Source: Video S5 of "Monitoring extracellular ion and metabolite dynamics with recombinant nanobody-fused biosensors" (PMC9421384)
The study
The authors fuse fluorescent FRET biosensors for potassium, pH or glucose to nanobodies, so that the purified proteins can be attached to the outside of living cells, and test whether they can follow changes in the fluid next to the cell surface.

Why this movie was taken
It accompanies a test of a HER2-targeted potassium sensor on SkBr3 cells, a human HER2-positive breast cancer line, using digitonin, a detergent applied to permeabilise cells. The movie shows cell shape only: greyscale widefield brightfield images, with no fluorescent marker displayed. Left panel: DMSO vehicle control, diluted in buffer to match. Right panel: digitonin (50 µL of a 200 µM solution; the methods give 10 µM final). Each was pipetted onto the cells during filming; labels (+DMSO, +Digitonin) mark the addition. The legend does not say whether these cells carried the sensor. One frame every 10 s, clock in min:s, about 10 min in total. Scale bar 50 µm.

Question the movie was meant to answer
Does the appearance of the cells change after digitonin compared with DMSO, and if so how and when?

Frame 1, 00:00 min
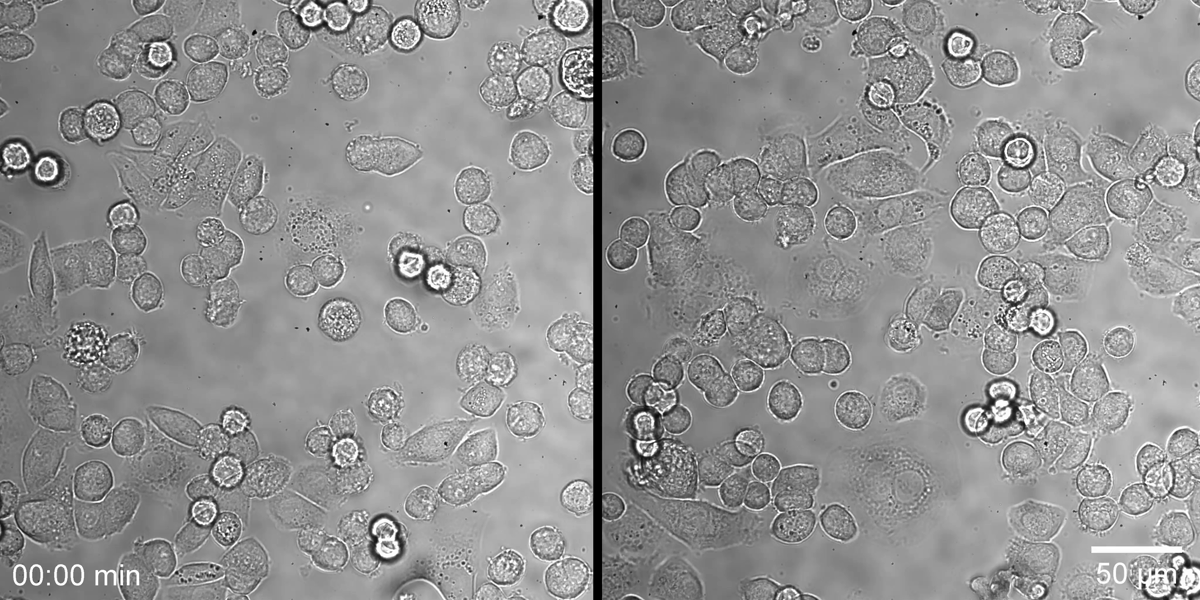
SkBr3 cells are epithelial breast cancer cells that carry very large amounts of the receptor HER2 on their surface, which gives a HER2-binding nanobody sensor its docking site. Like other animal cells, they depend on an intact plasma membrane: the Na⁺/K⁺-ATPase spends ATP to keep potassium high inside and sodium low, and this balances the osmotic pull of trapped proteins and so holds cell volume steady. Digitonin binds membrane cholesterol and makes the membrane leaky, so potassium should run out past the surface where a sensor would sit. This movie asks what that does to the cells' form, with DMSO controlling for solvent and pipetting.

Neither panel carries an addition label yet, so this is the baseline. Both populations are mixed: rounded cells in small clusters sit beside thinly spread ones, a variety typical of this line. Most have crisp edges and finely granular cytoplasm, as expected if their membranes are intact, since contrast here comes largely from dense cytoplasm against dilute medium. A few spread cells hold dark granules or vacuoles. The strongly refractile spheres on or beside the clusters are probably rounded-up, loosely attached cells; their refractility means dense contents, so most probably still have a membrane to lose, even if some are dying. Because both panels contain them, they cannot be attributed to treatment.

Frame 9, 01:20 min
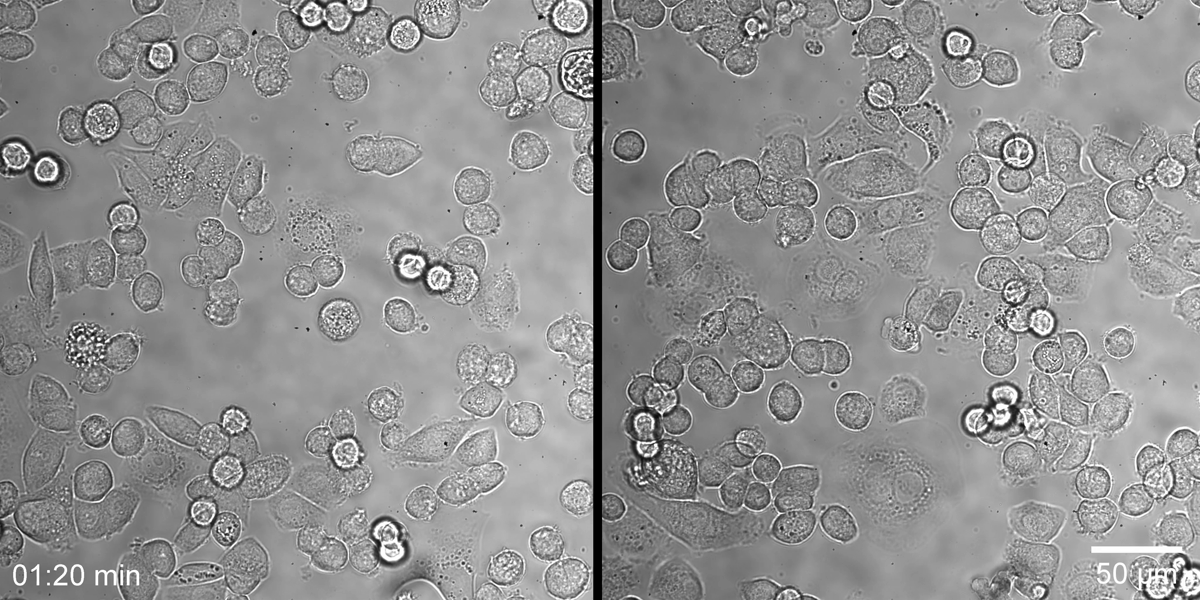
Both populations are still holding steady, and neither panel shows an addition label yet. Almost every cell keeps its outline, size and grainy cytoplasm over these 80 seconds, as expected when ion pumping offsets passive leak and cell volume stays constant. Most spread cells do not visibly move, but in the panel awaiting digitonin one very flat cell, which seems to hold two nuclei, creeps outward: the edge of its thin sheet advances at roughly 1 µm a minute. In other cells such advance is driven by actin assembly, so this cell is probably energised and intact.

The other exception is a rounded, granular cell beside two spread neighbours. It already has pale bulges in the first frame, puts out another on its lower side within about 20 seconds, and a further one by 01:00-01:20. These are probably blebs: membrane comes away from the actin cortex, and internal pressure fills it with cytosol that contains few organelles, hence the clear look. Stressed or dying cells often bleb, but healthy ones can too. Because it precedes the labelled addition, it should count as background, and later blebbing must exceed such isolated events to be credited to digitonin.

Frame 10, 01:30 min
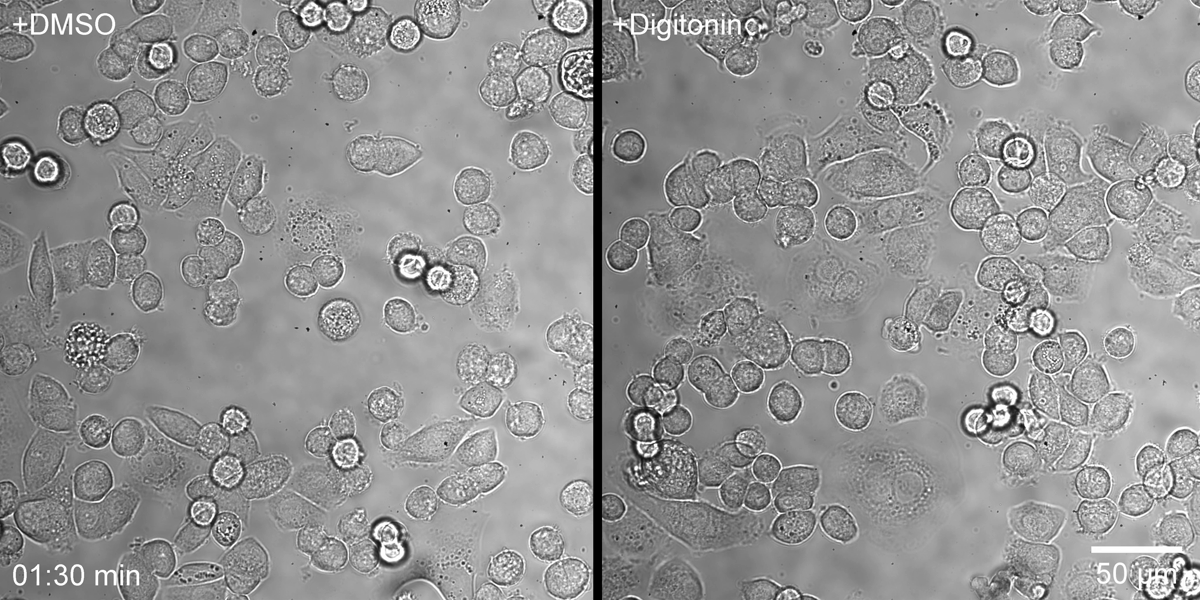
Both populations have now been dosed, as the addition labels mark, but neither shows a response yet. The cells in digitonin keep the same outlines, granular cytoplasm and attachments to their neighbours as ten seconds earlier, with no new blebs, swelling or loss of edge contrast. The DMSO cells also stay in place, with edges as sharp as before.

This silence does not show that the membranes are still intact. Digitonin must first mix through the medium, enter the membrane and gather enough cholesterol into complexes to make it leaky. Even then, potassium and sodium could start crossing before the cell changes shape, because visible swelling needs net entry of salt and water. Loosely attached spheres remain beside their clusters in both panels, so the pipetting did not visibly wash them away.

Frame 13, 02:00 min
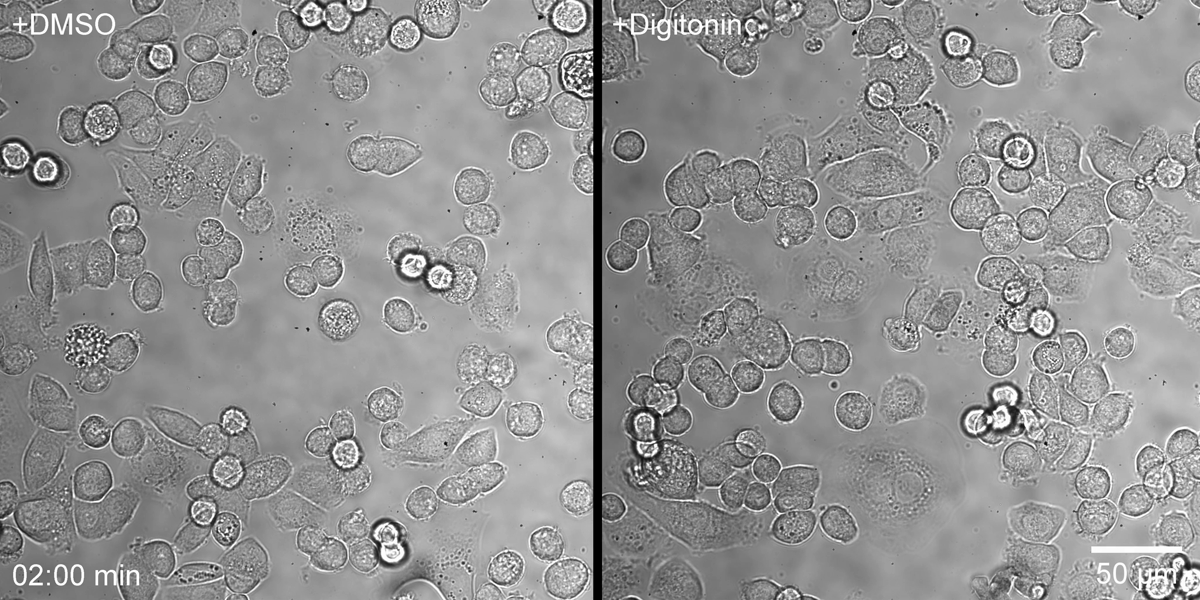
Thirty seconds after the addition labels appeared, the digitonin-treated cells still look much like the DMSO controls. Rounded cells keep their diameter, spread cells keep their thin margins and contacts with neighbours, and the cytoplasm stays granular, with no new blebs or clear loss of contrast against the medium. Any net movement of water, or loss of dense cytoplasm, is therefore still too small to show in brightfield.

Several states would fit this. Too little digitonin may have reached and entered these membranes, or small leaks may already be passing ions while the Na⁺/K⁺-ATPase partly offsets them. Potassium leaving as sodium enters would also change the cells' ion content with little initial change in volume. Brightfield cannot separate these possibilities. The edges of nearly all DMSO cells change contrast together between 01:40 and 01:50, probably a small focus shift from pipetting, but the cells keep their form. Solvent and pipetting therefore cause no obvious immediate shape change, and these cells remain a useful baseline.

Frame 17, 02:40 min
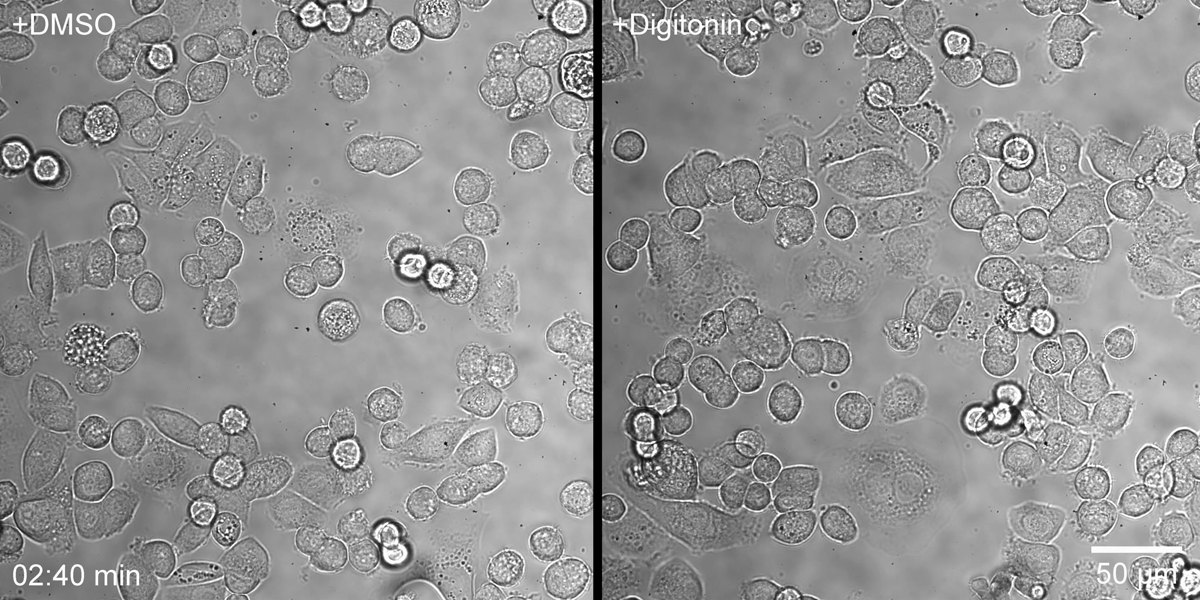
The digitonin-treated cells still hold their form 70 seconds after the label appeared, and they have not clearly diverged from the DMSO controls. Rounded cells keep their diameters, spread cells keep their thin margins, and granules and visible nuclei show no consistent change. No widespread swelling, blebbing or fading has begun, so any leak has not yet moved enough water or cytoplasm to show here.

Two cells show that active processes probably continue in the presence of digitonin. The very flat cell keeps pushing its thin margin outward at roughly 1 µm a minute. The granular cell that was already bulging before addition keeps changing its pale bulges over these 40 seconds, while its neighbours stay smooth. In other cells, such shifting blebs are driven by actomyosin squeezing the cytoplasm and are pulled back as a new cortex forms, which uses ATP. If so here, both cells still hold energy, and the bulging one internal pressure. Because both activities predate treatment, neither is evidence of a digitonin effect.

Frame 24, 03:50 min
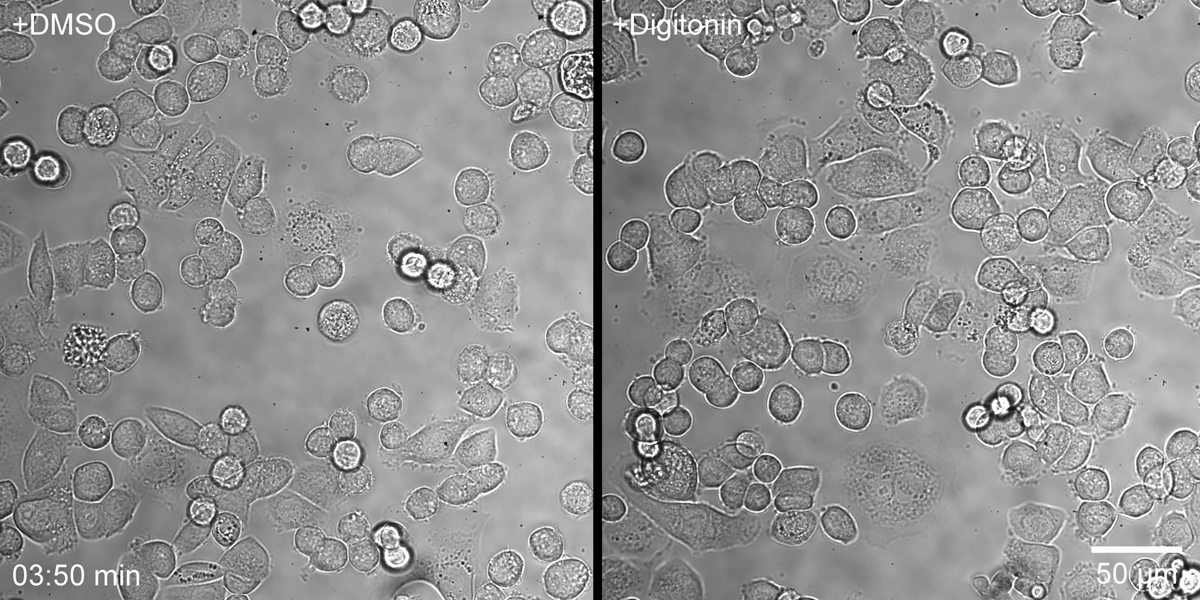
The first departures from the controls appear 130-140 seconds after the label, in an attached cell and a loose sphere almost together. The very flat cell, which had been advancing, stalls and begins to withdraw its thin margin by 03:40, and its granules stand out more by 03:50. One sphere on a rounded cluster keeps its bright centre and dark rim until 03:40, then loses both within ten seconds, leaving a granular body still in place. A rounded cell with dark granules also loses its crisp rim at 03:50. Abrupt fading probably means that a leaky membrane has let water in or protein out, since refractility depends on dense contents. The retraction suggests that digitonin also ends active spreading, through lost energy, calcium entry or failing adhesion; the movie cannot say which.

The spheres of another clump tilt and slide over each other, so dimming of its upper sphere should not be read as lysis. Most DMSO spheres stay bright, though one fades slowly over minutes; the ten-second loss is what differs. Other attached cells mostly keep their size and edges. The cell that blebbed before addition still carries pale bulges.

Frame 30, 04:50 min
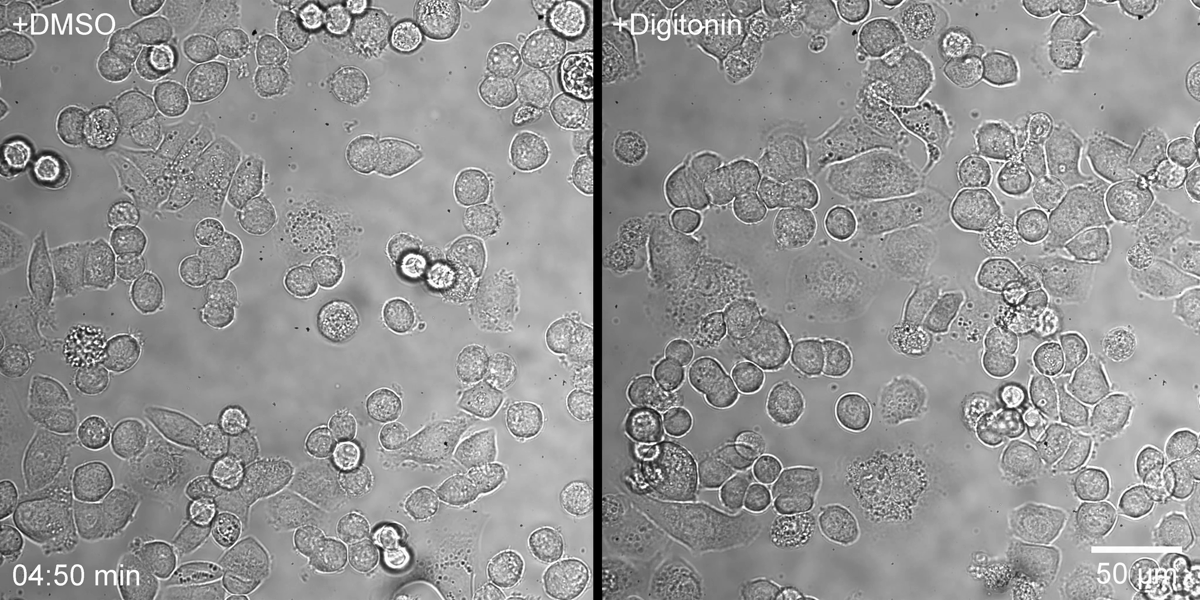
Digitonin is now breaching many cells, attached and loose, one cell at a time. The very flat cell finishes withdrawing its sheet, shrinking from roughly 75 to 50 µm across into a coarsely granular mass by about 04:20. The cell that blebbed before addition loses its bulges and turns granular by 04:10. A rounded cell at a cluster's edge loses its smooth rim around 04:30, and several small rounded cells away from the main clusters turn into rimless granular bodies by 04:40-04:50. More refractile spheres also lose their brightness. DMSO cells keep their borders.

Losing soluble protein through a leaky membrane would bring the cell's refractive index closer to the medium's, erasing the edge while making organelles stand out. In other work, digitonin removes cytosolic protein while leaving organelles intact (PMC12418099). Remnants do not simply stay put: from 04:00 the first sphere to fail expels a round body, possibly its nucleus, about 20 µm away on a trail of granules. Many cells change within 10-30 seconds while immediate neighbours stay crisp, suggesting a threshold set by each cell, probably by its cholesterol or detergent exposure.

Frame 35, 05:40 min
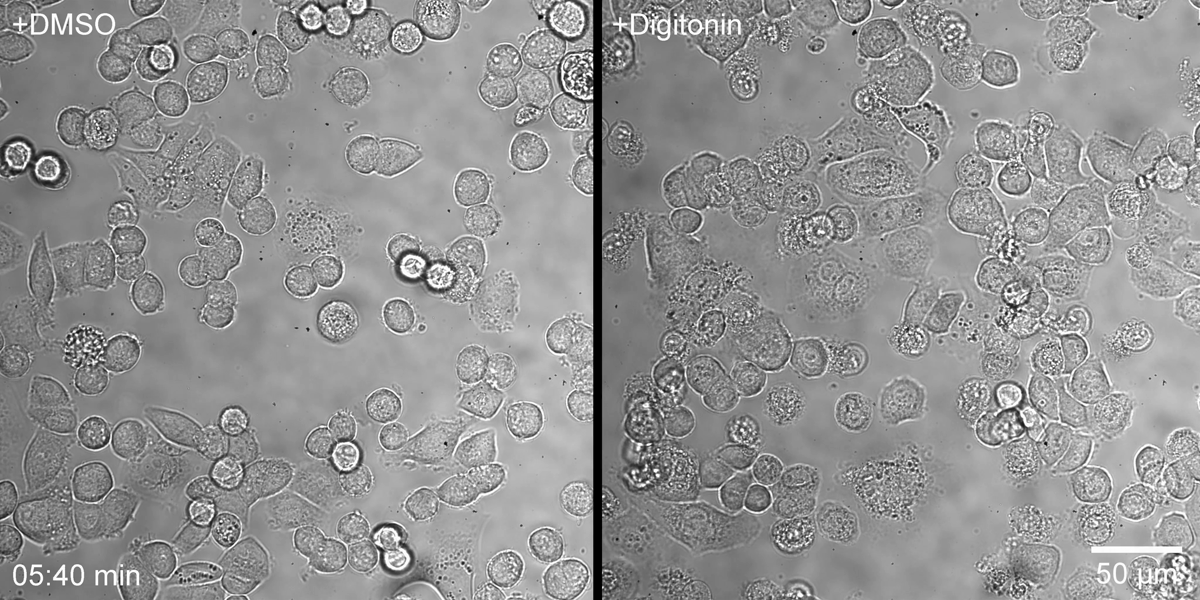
Digitonin permeabilisation is now spreading through the attached population, and several rounded cells swell as their rims fade. In separate cells followed here, the footprint grows by roughly 10-30% over about a minute while the bright edge weakens; DMSO controls change far less and keep theirs. This fits a small leak first admitting salt and water, because trapped protein still pulls water in, before the membrane lets protein out. Vesicles containing cholesterol also enlarge in digitonin before rupturing (PMC6332127). One cell puts out a large, clear bleb at about 05:00-05:30, which has gone by 05:40.

In one touching pair, the outer cell is a rimless granular body by 05:20. Its partner swells yet keeps its outline and shows a clearer nucleus, so nearly equal exposure does not give simultaneous failure.

As cytosol is probably lost, round, nucleus-like bodies stand out, some with a central nucleolus-like spot. By 05:40 the pair's outer cell and several others have such a body displaced to one side of the granular material, probably because weakened cortex and cytoskeleton let the nucleus shift or bulge out. Several clustered and spread cells still keep sharp edges.

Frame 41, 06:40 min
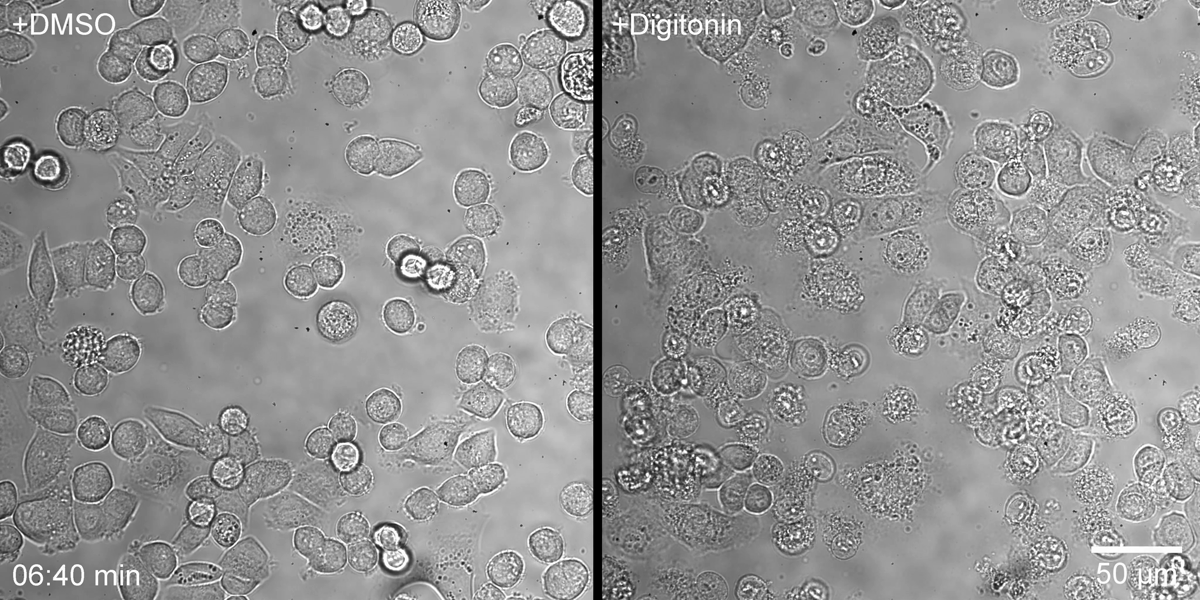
Digitonin has now permeabilised most of the visible attached cells, while the DMSO cells keep their form. A lone polygonal cell still has a definite border at 05:50, softens at 06:00 and is a coarsely granular remnant by 06:10. A bright sphere in a cluster lasts until about 06:20 and has lost its refractility by 06:40, so even loose spheres differ widely in when they fail. The surviving partner of the earlier touching pair keeps its rim although its footprint is now about 30% above baseline, so swelling does not lead straight to failure.

Permeabilised cells keep reorganising. A second very flat cell turns granular by 06:00, then draws inward into a smaller clump. Its membrane may have opened before the cytoskeleton lost all tension; calcium entry could promote contraction, or adhesions may simply be failing. Elsewhere, a round, nucleus-like body emerges as granules gather to one side, strengthening the case for nuclear displacement. A few cells still have sharp edges, but that does not exclude smaller ion leaks.

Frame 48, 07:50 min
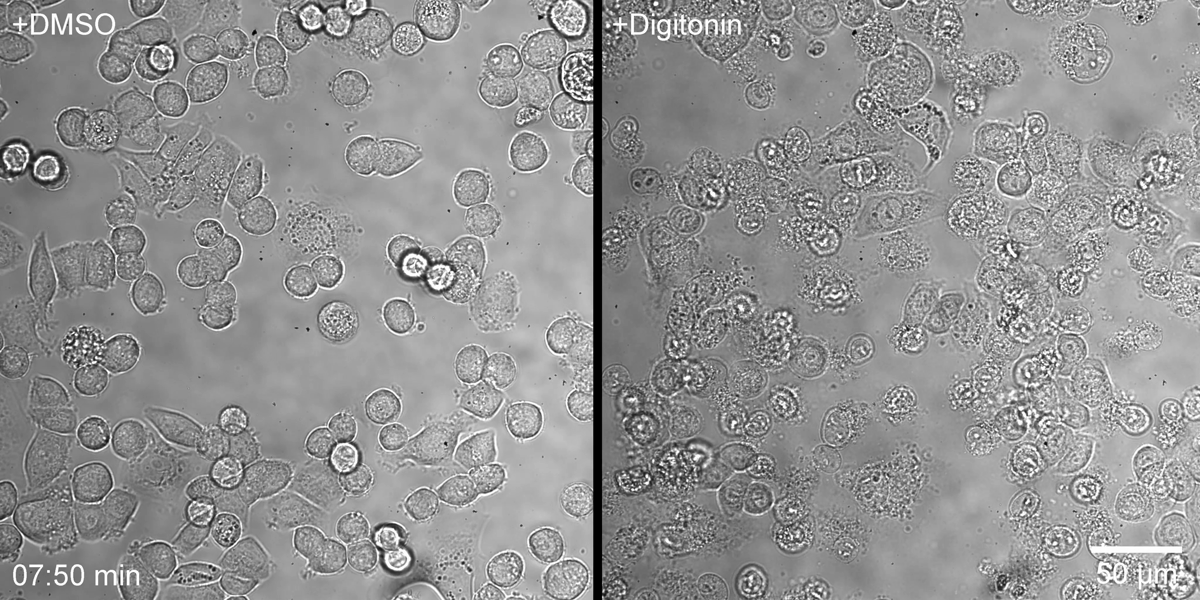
Digitonin keeps recruiting late-failing cells, now breaking up the tightly packed cluster that had been largely intact. Its cells turn granular one after another between about 06:50 and 07:50, and the sharp lines where they met fade. A very flat cell, almost invisible before, stands out as a patch of coarse granules around 07:30-07:40, six minutes after the label. One rounded cell in the cluster keeps its strong rim beside failed neighbours, again suggesting differing membrane thresholds, though shielding from detergent in packed cells could also delay failure. The large cell above the spread one with dark granules rounds out, and a clear gap opens between its granules and its still-smooth border, as expected if water enters before the membrane gives way.

Permeabilised remnants are also losing their anchorage. After one of two neighbouring cells loses its rim, granular material beside them swings out of place between 07:20 and 07:50, partly out of focus, probably because adhesions or cell contacts have given way; fluid flow may help move it. Many other remnants stay put, so permeabilisation does not promptly release every cell. DMSO cells keep their borders.

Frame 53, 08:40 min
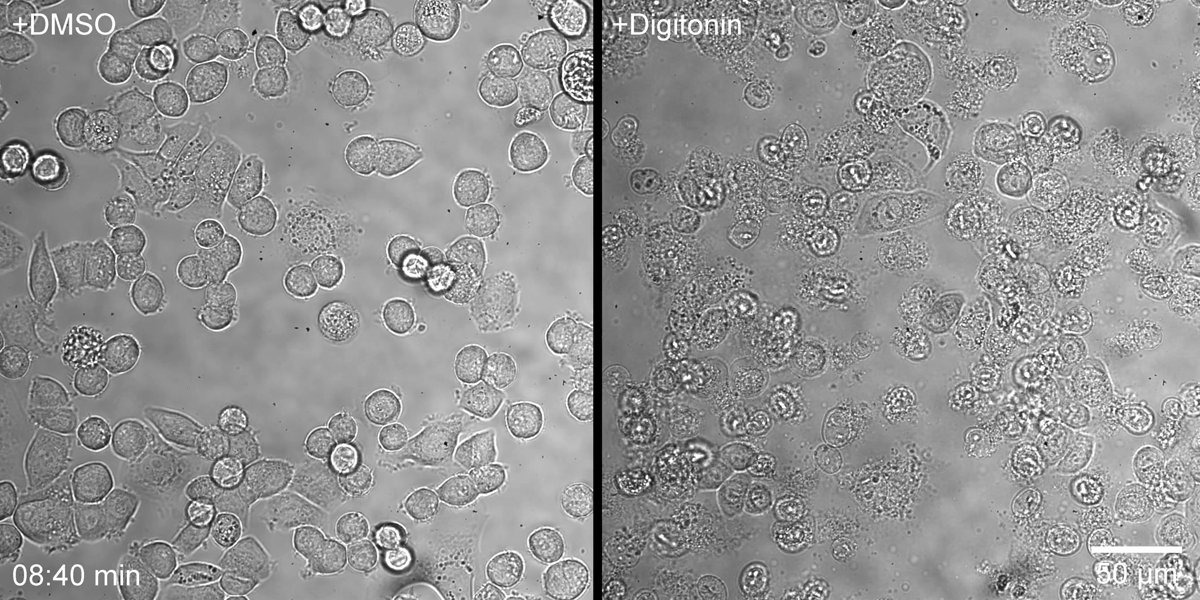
Digitonin is still taking down late holdouts one at a time, more than seven minutes after the label. In one touching pair, the paler cell keeps its smooth outline until about 08:10, then becomes a rimless granular body by 08:30, while its denser partner stays sharply bounded. Near the field's edge, another smooth cell turns granular around 08:10-08:20. These failures look like the earlier ones, consistent with the same loss of cytosol through cell-specific thresholds.

Material is also lifting off. A bright body leaves its clump at about 08:10-08:20, exposing a granular remnant, as an out-of-focus shadow drifts away; this supports loosened anchorage with flow carrying material. At about 08:10 a round, strongly rimmed body emerges beside a small sphere, at the edge of a cell that had already turned granular, so it is probably a displaced nucleus; recovery of an intact membrane is unlikely. Its rim looks darker by 08:40, but the drifting shadow reaches it at the same time, so overlap is the likelier cause.

A few spread and clustered cells still hold sharp borders. DMSO cells keep theirs.

